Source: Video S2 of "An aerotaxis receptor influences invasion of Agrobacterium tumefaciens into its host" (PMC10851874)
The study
The authors delete atu1027, a gene predicted to encode a chemoreceptor with a globin domain, in the plant-pathogenic soil bacterium A. tumefaciens C58, and compare wild type, deletion mutant and complemented strain in tests of motility, response to air, biofilm formation and plant infection.

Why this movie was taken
It shows the deletion mutant C58Δ1027; companion movies show wild type and the complemented strain. Mid-log cells were washed and suspended in chemotaxis buffer with 14.6 mM sucrose as energy source. A small drop (2 or 3 µl; the paper gives both) was placed on a coverslip and inverted over a hollowed slide, so that air surrounded the drop. Single-panel, unstained greyscale optical microscopy at 1,000× magnification. The paper's still photographs were taken at drop edges after 5, 10 and 15 min; when this movie was filmed and its real duration are not stated. There is no clock, scale bar or label, and nothing in the frames marks the drop edge.

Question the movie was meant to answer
How do cells of this strain move and distribute themselves in a drop exposed to air, and does this change over the recording?

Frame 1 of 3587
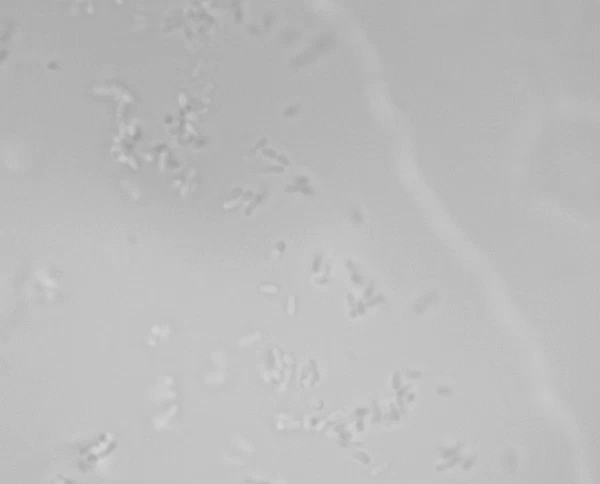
These are rod-shaped *Agrobacterium tumefaciens* cells lacking Atu1027, a predicted chemoreceptor whose globin domain would probably bind oxygen through a heme. In related systems, receptors of this kind control the kinase CheA, which phosphorylates CheY, and CheY alters flagellar rotation so that cells bias their swimming along a gradient. Sucrose fuels respiration here. Because the cells consume oxygen while air resupplies it at the drop surface, an oxygen gradient probably forms, though nothing in the movie measures it. The test is whether cells without this one receptor still swim, and whether they gather or spread in a particular direction. Their flagella and other chemoreceptors should remain; the genome predicts 20 receptor genes [PMC8466855].

At the start, the mutant cells are unevenly distributed. Many sit in loose groups of a few to a dozen or more, touching side by side or end to end, with a few single rods between them. Sharp and blurred rods together show that cells occupy several depths. Hardly any lie beyond the faint curved band, and a strip about two to three cell lengths wide just inside it is nearly empty. In the companion movies a similar bright contour separates moving cells from an empty field, so the band is probably the drop edge, though nothing here labels it. The groups could reflect adhesion between cells, incomplete dispersal after washing or settling on a surface. One still frame cannot separate swimming from drift or Brownian jiggling, so motility and any response to air remain open.

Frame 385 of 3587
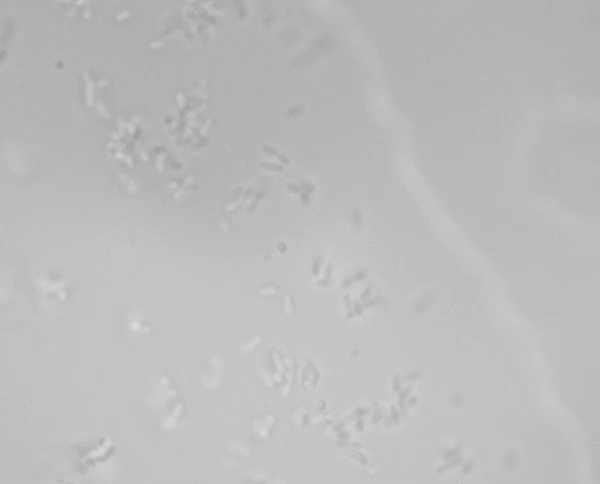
Most of the mutant cells stay put, which points to cells held to one another and probably to a surface. The large groups keep nearly the same members and outlines, and even several single rods barely shift or turn. In one group the rods splay outward from a shared centre. *Agrobacterium* is known to form such rosettes through a polar polysaccharide [PMC4018554], but adhesin is not visible here.

Some contacts do give way. A curved arm of cells swings off the rosette, turns through roughly a right angle as one piece, and by the end of the interval its other end lies beside the rosette again. A small clump also comes away from the end of the long chain, drifting about a cell length or more.

A few cells are free. One faint rod glides through the open area for several cell lengths on a path that doubles back. A two-rod body beside two parallel rods turns and creeps about one and a half cell lengths toward the central cluster, changing depth as it goes. They move at most about a cell length between distinct images, in differing directions. Diffusion, local drift or weak swimming could each explain this, but one uniform flow could not. No net gathering has appeared, so any air response remains untested.

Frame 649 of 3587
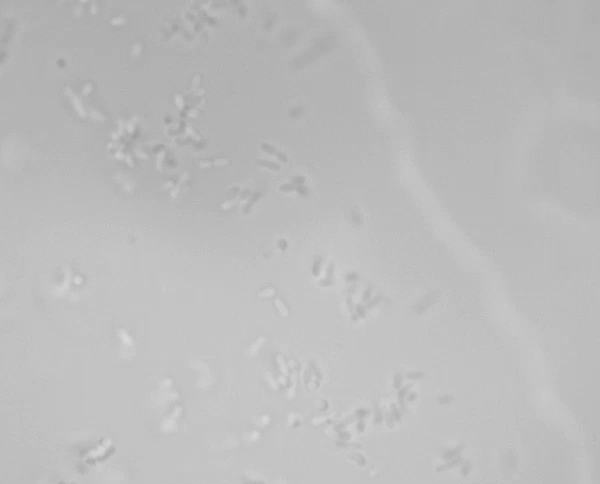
The mutant cells are still reshuffling locally rather than migrating. Most visible rods and small groups turn or shift by about a cell length or less, gradually and in differing directions. The Y-shaped group beside the rosette pivots while its rods remain together, so these cells behave as a joined unit. Its slow turning fits Brownian rotation around a loose tether, although weak flagellar torque cannot be excluded.

Near the neighbouring cluster, two rods lying end to end come fully into focus, line up with the cluster's lowest rod, then swing away together without separating. They could be a late-dividing pair, since mid-log cells were used, or two cells stuck pole to pole. The rosette hardly moves, consistent with firmer attachment, whereas the cluster beside it becomes more open as a rod at its side disappears and its lower rods rearrange.

Two free cells can be followed. One crosses the open area toward the two single rods there, passes them without sticking and turns back. Another wanders to and fro below the triangular group nearest the band. Neither moves more than about a cell length between distinct images, so diffusion, drift or weak swimming remain possible. Cells neither gather along the curved band nor cross it in numbers, so there is still no sign of a directed air response.

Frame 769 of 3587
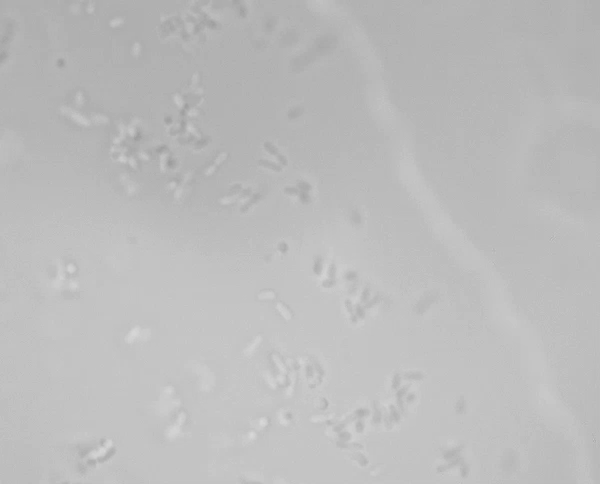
The mutant cells still move mainly by turning in place, with most groups keeping their members and positions. The end-to-end pair beside the rosette swings from nearly level to steeply tilted early in the interval, then mostly holds that angle without its rods parting. A continuously turning flagellar motor on a freely tethered cell should carry it through repeated full turns; this arrested partial turn better fits Brownian rotation, or a brief push, limited by a tether or the surface. The bond could be unfinished division or polar adhesion.

An isolated out-of-focus rod, or close pair, turns more steadily through about a quarter turn with little displacement, and the Y-shaped group pivots as a unit. Nearby rods barely turn, so uniform flow is a poor explanation. Near the faint band, a blurred rod shifts about a cell length and reorients, but one such move does not establish swimming. The cells show no net migration toward or away from the band.

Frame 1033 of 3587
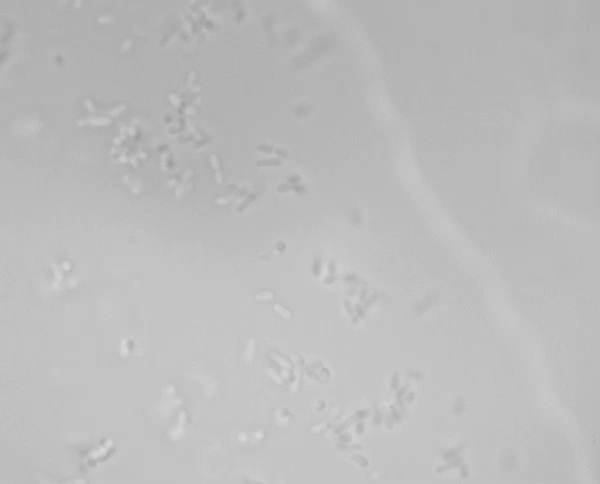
The mutant cells keep fidgeting around fixed contacts, and the end-to-end pair now gives a clearer reason to favour Brownian motion. It swings down to nearly level, then back through its starting tilt and past vertical to lean the other way, its rods still joined. So my earlier "arrested" turn was only a pause. A reversing, irregular swing fits thermal rotation on a flexible tether better than steady flagellar torque, although intermittent pushing remains possible.

The Y-shaped group levels out and shifts about a cell length toward the rosette without visibly losing rods, whereas two small rods near the uppermost cluster drift the opposite way; uniform flow therefore cannot explain both. Elsewhere, a blurred clump shrinks to a compact spot, probably as its rods tip toward end-on.

The rosette stays put, and no sustained runs or net movement relative to the band appear. Cell-cell and probably surface adhesion dominates here; these tethered cells cannot show whether losing Atu1027 alters aerotaxis.

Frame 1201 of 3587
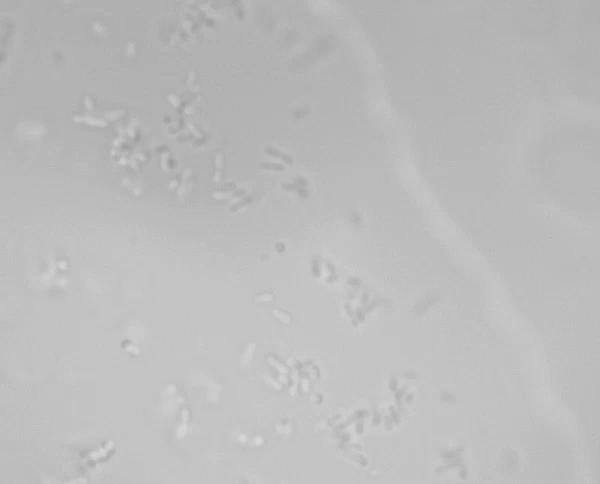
The mutant cells remain mostly tethered, but one cell near the upper band travels. A faint rod emerges beside the rods closest to that part of the band and moves about three and a half cell lengths away from them, over only a few distinct images, smearing as it turns. It then lingers and fades from focus. This is quicker and straighter than the tethered cells' rocking, so brief weak swimming is possible, though diffusion or drift is not excluded.

The isolated clump that I read as tipping end-on shows how loose its joints are. Its in-focus rod swings from upright to a slant over the first half of the interval, then largely holds, while a blurred companion shifts irregularly from beside it to above it. The companion never leaves, so it is probably held to the same clump at another depth. This wandering, without full steady turns, again fits Brownian motion better than a rotating flagellar motor.

The end-to-end pair swings back to nearly upright, still joined. Lower down, a small clump closes on neighbouring rods until they seem to touch, though depth overlap could mimic contact. The cells show no net shift relative to the band.

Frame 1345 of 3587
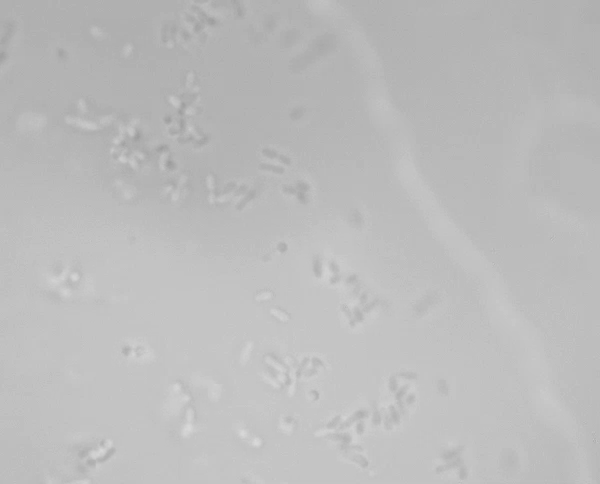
Contacts among the mutant cells keep being made and loosened, and cells still show no directed travel. Early in the interval, two further rods appear against the upper end of the end-to-end pair, stay there for several distinct images while the pair leans, then are gone. They may have been a small loose group that touched and left, or cells tipping into and out of focus. The pair then stands upright and settles so that its lower end meets the neighbouring zigzag of rods, and it stays there. That looks like new pole contact, perhaps adhesive, although overlap in depth remains possible.

A gap opens within the large central cluster, so some of its cells are only loosely held. The isolated clump swings again, its companion returning beside the sharper cell, as expected for a flexible tether. The Y-shaped group shifts away from the rosette while a blurred clump below it drifts the opposite way, which again argues against uniform flow.

A faint rod in the open area persists for a few images and wanders about half a cell length, so it is not a swimmer crossing focus. The cells show no net shift relative to the band.

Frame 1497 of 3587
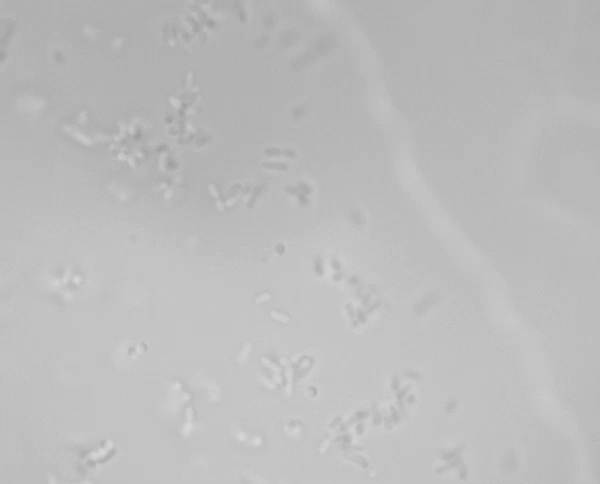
The new contact made by the end-to-end pair now looks like a real joint. Late in the interval the pair tilts over from upright, its upper end swinging away while its lower end stays against the zigzag of rods. A pivot like that is hard to get from mere overlap in depth, so pole-to-pole adhesion becomes more likely, though the adhesin itself is unseen.

The Y-shaped group rocks from nearly level to a slant, back, and to a slant again, with its near end beside the rosette. This reversal fits thermal motion against a flexible link better than steady flagellar rotation. A rod at the end of the lowest large cluster also swings downward late without detaching, and the two parallel rods level out together while keeping their spacing, so they may be linked too.

The rosette stays anchored, no cell makes a trackable run, and the mutant cells still show no net shift relative to the band.

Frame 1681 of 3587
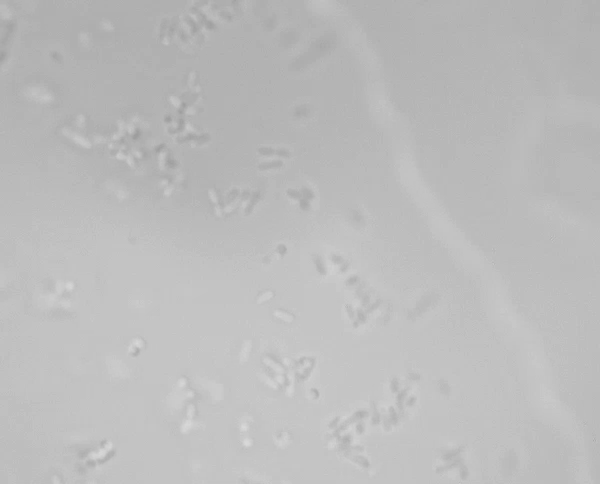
Most mutant cells remain tethered, but free cells now move in the space between the clusters and the band. One faint rod crosses about two cell lengths toward the triangular group nearest the band, then is lost from focus. Later another approaches from the same side and comes to rest against that group's outer arm, where it stays to the end of the interval. A group can therefore gain a cell, perhaps by adhesion, and this one arrives moving away from the band rather than toward it.

Near the lowest large cluster, a small blurred pair tips slowly from nearly level, then turns faster to nearly upright late in the interval, hardly travelling. The isolated clump also turns steeply, its two spots drawing closer, as expected if its rods keep tilting in depth. Both movements fit Brownian rotation of joined cells, although a brief flagellar push could contribute to the faster turn.

The two parallel rods now weaken my suggestion that they are linked: they tilt in opposite senses early, become parallel again, then converge at one end. The end-to-end pair keeps its lean and its contact with the zigzag. The rosette stays fixed, and the population shows no net movement relative to the band.

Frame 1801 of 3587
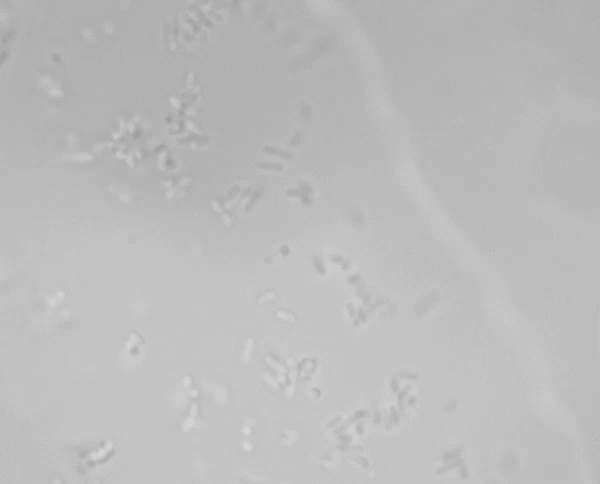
The mutant cells stay clustered, but one contact I took for a lasting joint proves less fixed. Early in the interval the end-to-end pair slips lengthwise past the end of the zigzag, so that its middle, not its lower pole, now meets it, and then it largely holds. This weakens my pole-to-pole reading: the pair may have let go and re-stuck, or slid along a loose contact or at a slightly different depth. Its two rods remain joined throughout, so that bond is clearly stronger.

Beside the rosette, the Y-shaped group's long rod sinks gradually from a slant to nearly level and stays there, a slow, limited turn like its earlier rocking and consistent with Brownian motion on a tether. The lowest large cluster also loosens late, with blurred rods appearing beside its lower arm.

In the last third, a faint rod appears at the end of the upper of the two parallel rods and turns there while staying close to it, perhaps a new polar contact. The cell that joined the triangular group nearest the band stays with it. The rosette holds, and the cells show no net shift relative to the band.

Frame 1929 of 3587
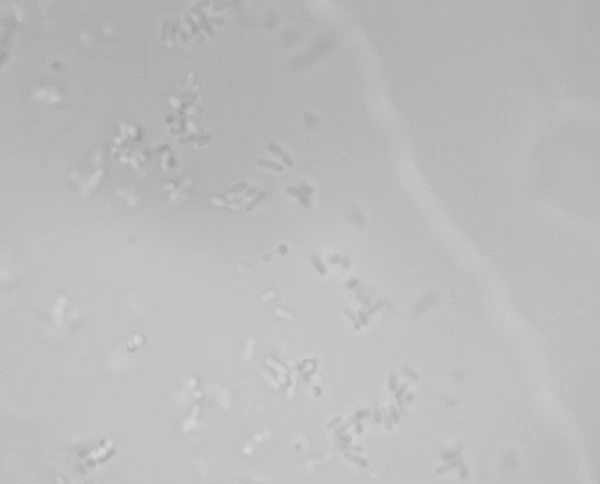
The mutant cells remain mostly held, but one cell makes the longest directed trip so far. Late in the interval a rod appears at the base of the triangular group nearest the band, probably the cell that had joined it, and crosses about five cell lengths along the inside of the band to beside the rod near the lowest large cluster. It covers this in about five distinct images, with one step of more than two cell lengths. That is faster than the wandering of other free cells, so weak swimming is likelier here, although the images are too sparse to prove one continuous run.

The Y-shaped group turns steadily from nearly level to a steep slant while moving about a cell length around the rosette, and its arm tips upright. A small gap shows at that end late, so the link may be letting go, or a thin polar joint may be unseen. The turn is well short of a full rotation, so Brownian motion remains likelier than a driving motor.

The end-to-end pair swings back to nearly level early, then rests along the zigzag, its contact acting as a movable hinge. The two parallel rods splay as one tilts and the other barely turns. The rosette holds, and no net migration is seen.

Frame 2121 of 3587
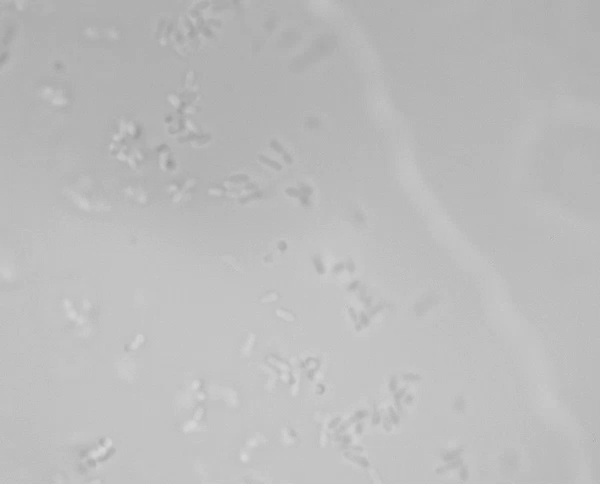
The Y-shaped group's turn now reverses, and the group parts from the rosette. Its long rod sinks from a steep slant, reaches nearly level late in the interval, then passes through to tilt the opposite way. In a close relative the flagellar motor turns only clockwise and varies its speed [PMC8429497], so a to-and-fro swing does not look like simple motor reversal; Brownian rotation fits better, though brief pushing is possible. The arm that pointed toward the rosette swings down with the group and stays part of it, while the gap widens and the group shifts about a cell length away. That link has therefore probably been lost.

The two splayed rods become nearly parallel again without touching, so they need not be joined. In the central cluster, an outer rod levels out and the group closes up. The end-to-end pair stays along the zigzag.

The cell that arrived beside the rod near the lowest large cluster is no longer distinct after the early part of the interval. A faint rod in the open area drifts about a cell length before fading. Most other cells remain held; the rosette keeps its place, and the cells show no net shift relative to the band.

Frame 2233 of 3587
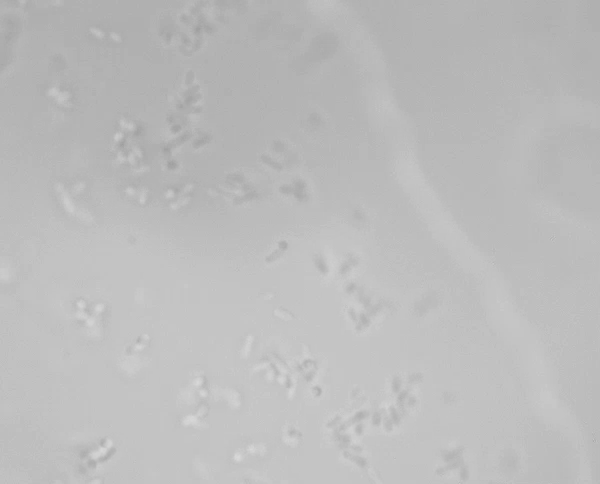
Most mutant cells remain tethered and rock gently, while the Y-shaped group, now clear of the rosette, keeps turning. Seen out of focus as a curved chain, it tips from nearly level to a clear slant over the first half of the interval, then mostly holds. A separate V-shaped clump far from the band turns and creeps less than a cell length, staying whole. The two parallel rods converge at one end again. These small, uncoordinated turns still fit Brownian motion on flexible links or of free groups.

The late, abrupt change in every cluster at once is a shift of focus, so the apparent opening of the group beside the rosette is not evidence that cells detached. It does suggest how the groups are built in depth: two spots in the open area now look like parts of one slanted rod or joined pair, and the Y-shaped group sharpens with its side arm still attached and a gap of more than a cell length from the rosette. Its parting from the rosette is therefore real and not a matter of depth alone.

Faint rods appear without tracks, and the cells show no net shift relative to the band.

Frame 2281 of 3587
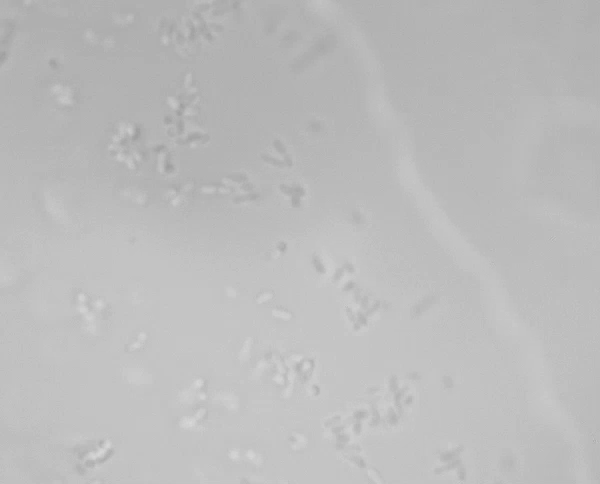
The mutant cells stay tethered, and most of the apparent change comes from focus moving away and then back. Different cells sharpen together at each setting, so the clusters span several depths. The group of spots on the outer side of the open area gains a clear rod beside it at one focus and loses it at the other. The slanted body above the two single rods of the open area collapses to a spot when focus returns, so it probably stands steeply in depth. The isolated clump farther from the band keeps its two parts at both settings, so its earlier shrinking still fits a real tilt. The end-to-end pair reappears level beside the zigzag, still joined.

One small, faint cell does move: it crosses the open area toward those two single rods by about two cell lengths, while the rods hardly travel. It is therefore probably free. Slow swimming, diffusion or local drift could all explain so short a path, especially without a known frame rate. The rosette holds, and the cells show no net shift relative to the band.

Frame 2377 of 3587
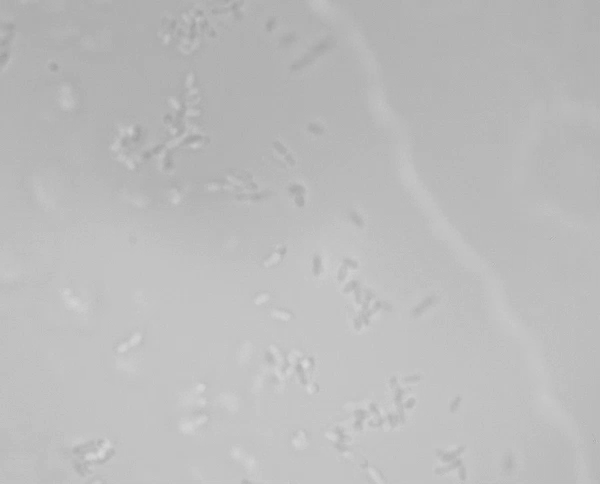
Most of the mutant population stays anchored, but the free cell from the last interval now has a short track. It moves fairly steadily away from the two single rods in the open area, toward the upper clusters, covering about two to three cell lengths while those rods hardly travel. The path is more directed than the tethered cells' rocking, but it seems slow beside typical flagellar swimming, unless playback or the frame rate misleads. A blurred body below the isolated two-part clump also shifts partly the same way early on, so local drift or diffusion competes with weak swimming.

The Y-shaped group leaves too. As one blurred body it slides about half a cell length farther from the rosette and stays much fainter than before at a similar focus, so it has probably moved in depth and floats free.

Late in the interval, refocusing sharpens single rods between the clusters and the band, at places where smudges already lay. These cells are therefore stationary at another depth. Rods also now appear to bridge the rosette and its neighbouring cluster, suggesting contacts that were out of focus, though they may only overlap.

The cells show no net shift relative to the band.

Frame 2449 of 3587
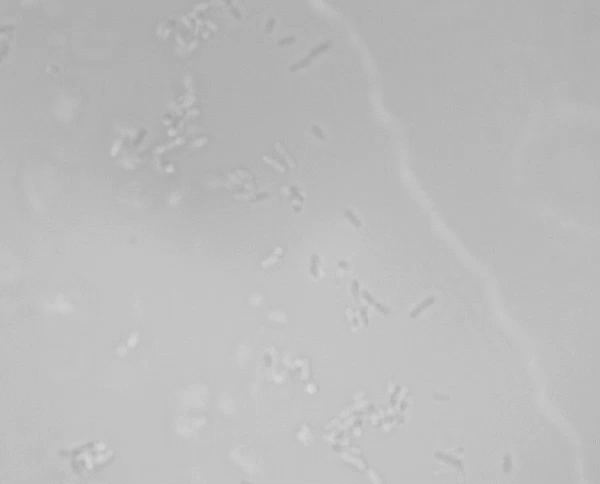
The mutant cells remain anchored, though a single rod near the lowest large cluster moves more freely than its neighbours. Over the first two-thirds of the interval it turns from nearly upright to nearly level while shifting about a cell length toward the cluster, then mostly holds. A blurred clump far from the band also levels out, mainly in the first half, then stops. Neither keeps rotating, so Brownian turning, perhaps on a loose tether, still fits better than a steadily driven flagellum.

Late refocusing sharpens stationary rods nearest the band together and resolves the long body beside it into two rods end to end, either a late-dividing pair or a polar contact. Cells farther from the band stay blurred, suggesting the cells rest along a sloping surface, possibly the drop's. The bridging rod beside the rosette fades only with this refocusing, so detachment is not shown. The cells make no trackable run and show no net shift relative to the band.

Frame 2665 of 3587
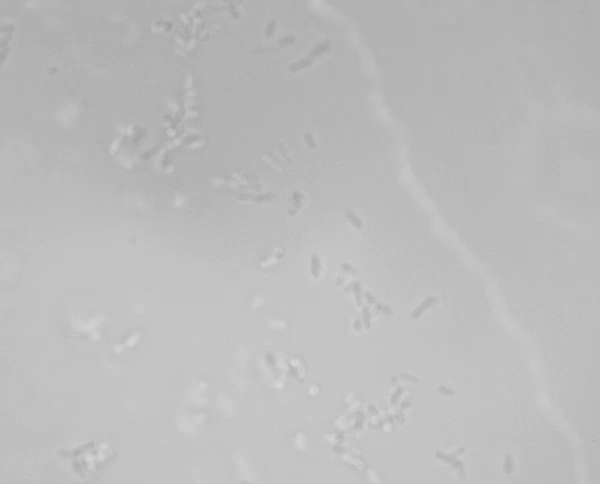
The mutant cells remain mostly tethered, but one blurred clump far from the band is evidently free or only weakly held. It creeps toward the slanted pair through most of the interval, covering roughly one to one and a half cell lengths while the pair stays put. Diffusion or slow local drift at another depth explains this better than coordinated swimming.

Nearer the band, the faint rod beside the lowest large cluster swings from nearly level to nearly upright, holds, then returns toward level. An isolated rod beside the upper band also reorients late, moving about half a cell length away from it. Both could be pivoting thermally on loose attachments; flagellar pushing remains possible.

The rod bridging the rosette and its neighbour shows again before the late refocus, so the cell itself probably tilts or moves in depth. Rods newly sharp at the end do not show recruitment. No trackable run or net shift relative to the band appears.

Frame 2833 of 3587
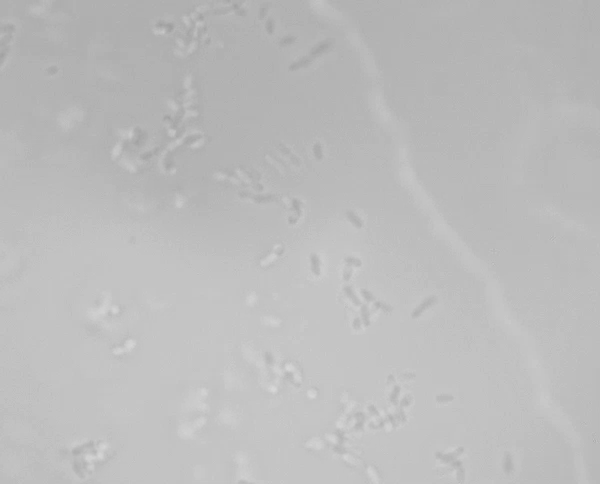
The mutant cells are still moving locally, held by loose contacts. The blurred clump far from the band does not close further on the slanted pair. It creeps sideways past it, then turns and sharpens late, probably tipping in depth, while the pair stays put. That change of course fits diffusion better than the steady drift I allowed.

The rod beside the lowest large cluster steepens by mid-interval, fades, then reappears level, so it swings to and fro without a full turn. The isolated rod beside the upper band turns upright early and shifts less than a cell length, this time slightly toward the band, then holds, which also suits thermal pivoting.

A blurred body comes to rest against the lowest large cluster from mid-interval, and the splayed group's lowest rod now seems to touch its neighbouring clump. These may be new adhesive contacts, or overlap in depth. No trackable run or net shift relative to the band appears.

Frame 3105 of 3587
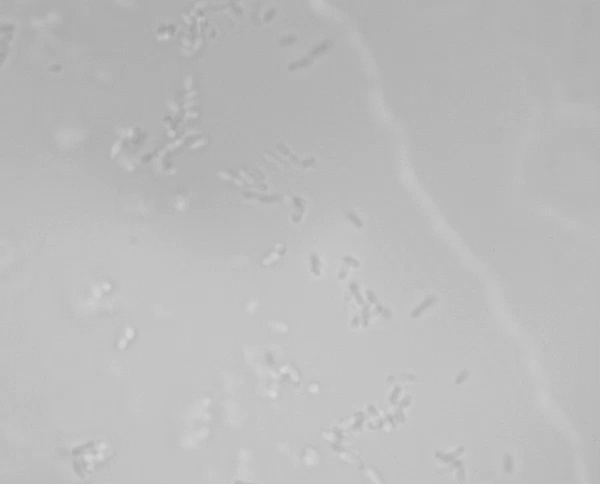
The mutant cells keep making and breaking contacts, and the two possible new contacts in my last note do not last. The blurred body resting against the lowest large cluster comes away around mid-interval and ends about a cell length off, and blurred rods on that cluster's upper side disappear at about the same time. A gap also reopens between the splayed group's lowest rod and its neighbouring clump. Weak adhesion could have failed; overlap in depth remains possible.

The rod beside the lowest large cluster swings round to the band side of its attachment during the first half and then rocks there. Its positions so far all lie on one small ring, less than a cell length in radius, and it moves both ways around it. That is what a cell held by one pole would do. The swing carries it about one and a half cell lengths toward the band but is not travel, and its irregular, reversing steps fit Brownian rotation better than a steadily turning flagellum.

Near the splayed group, a single upright rod gradually tips toward level until its end meets one of the two parallel rods, perhaps a polar contact. Most other cells hold position, with no net shift relative to the band.

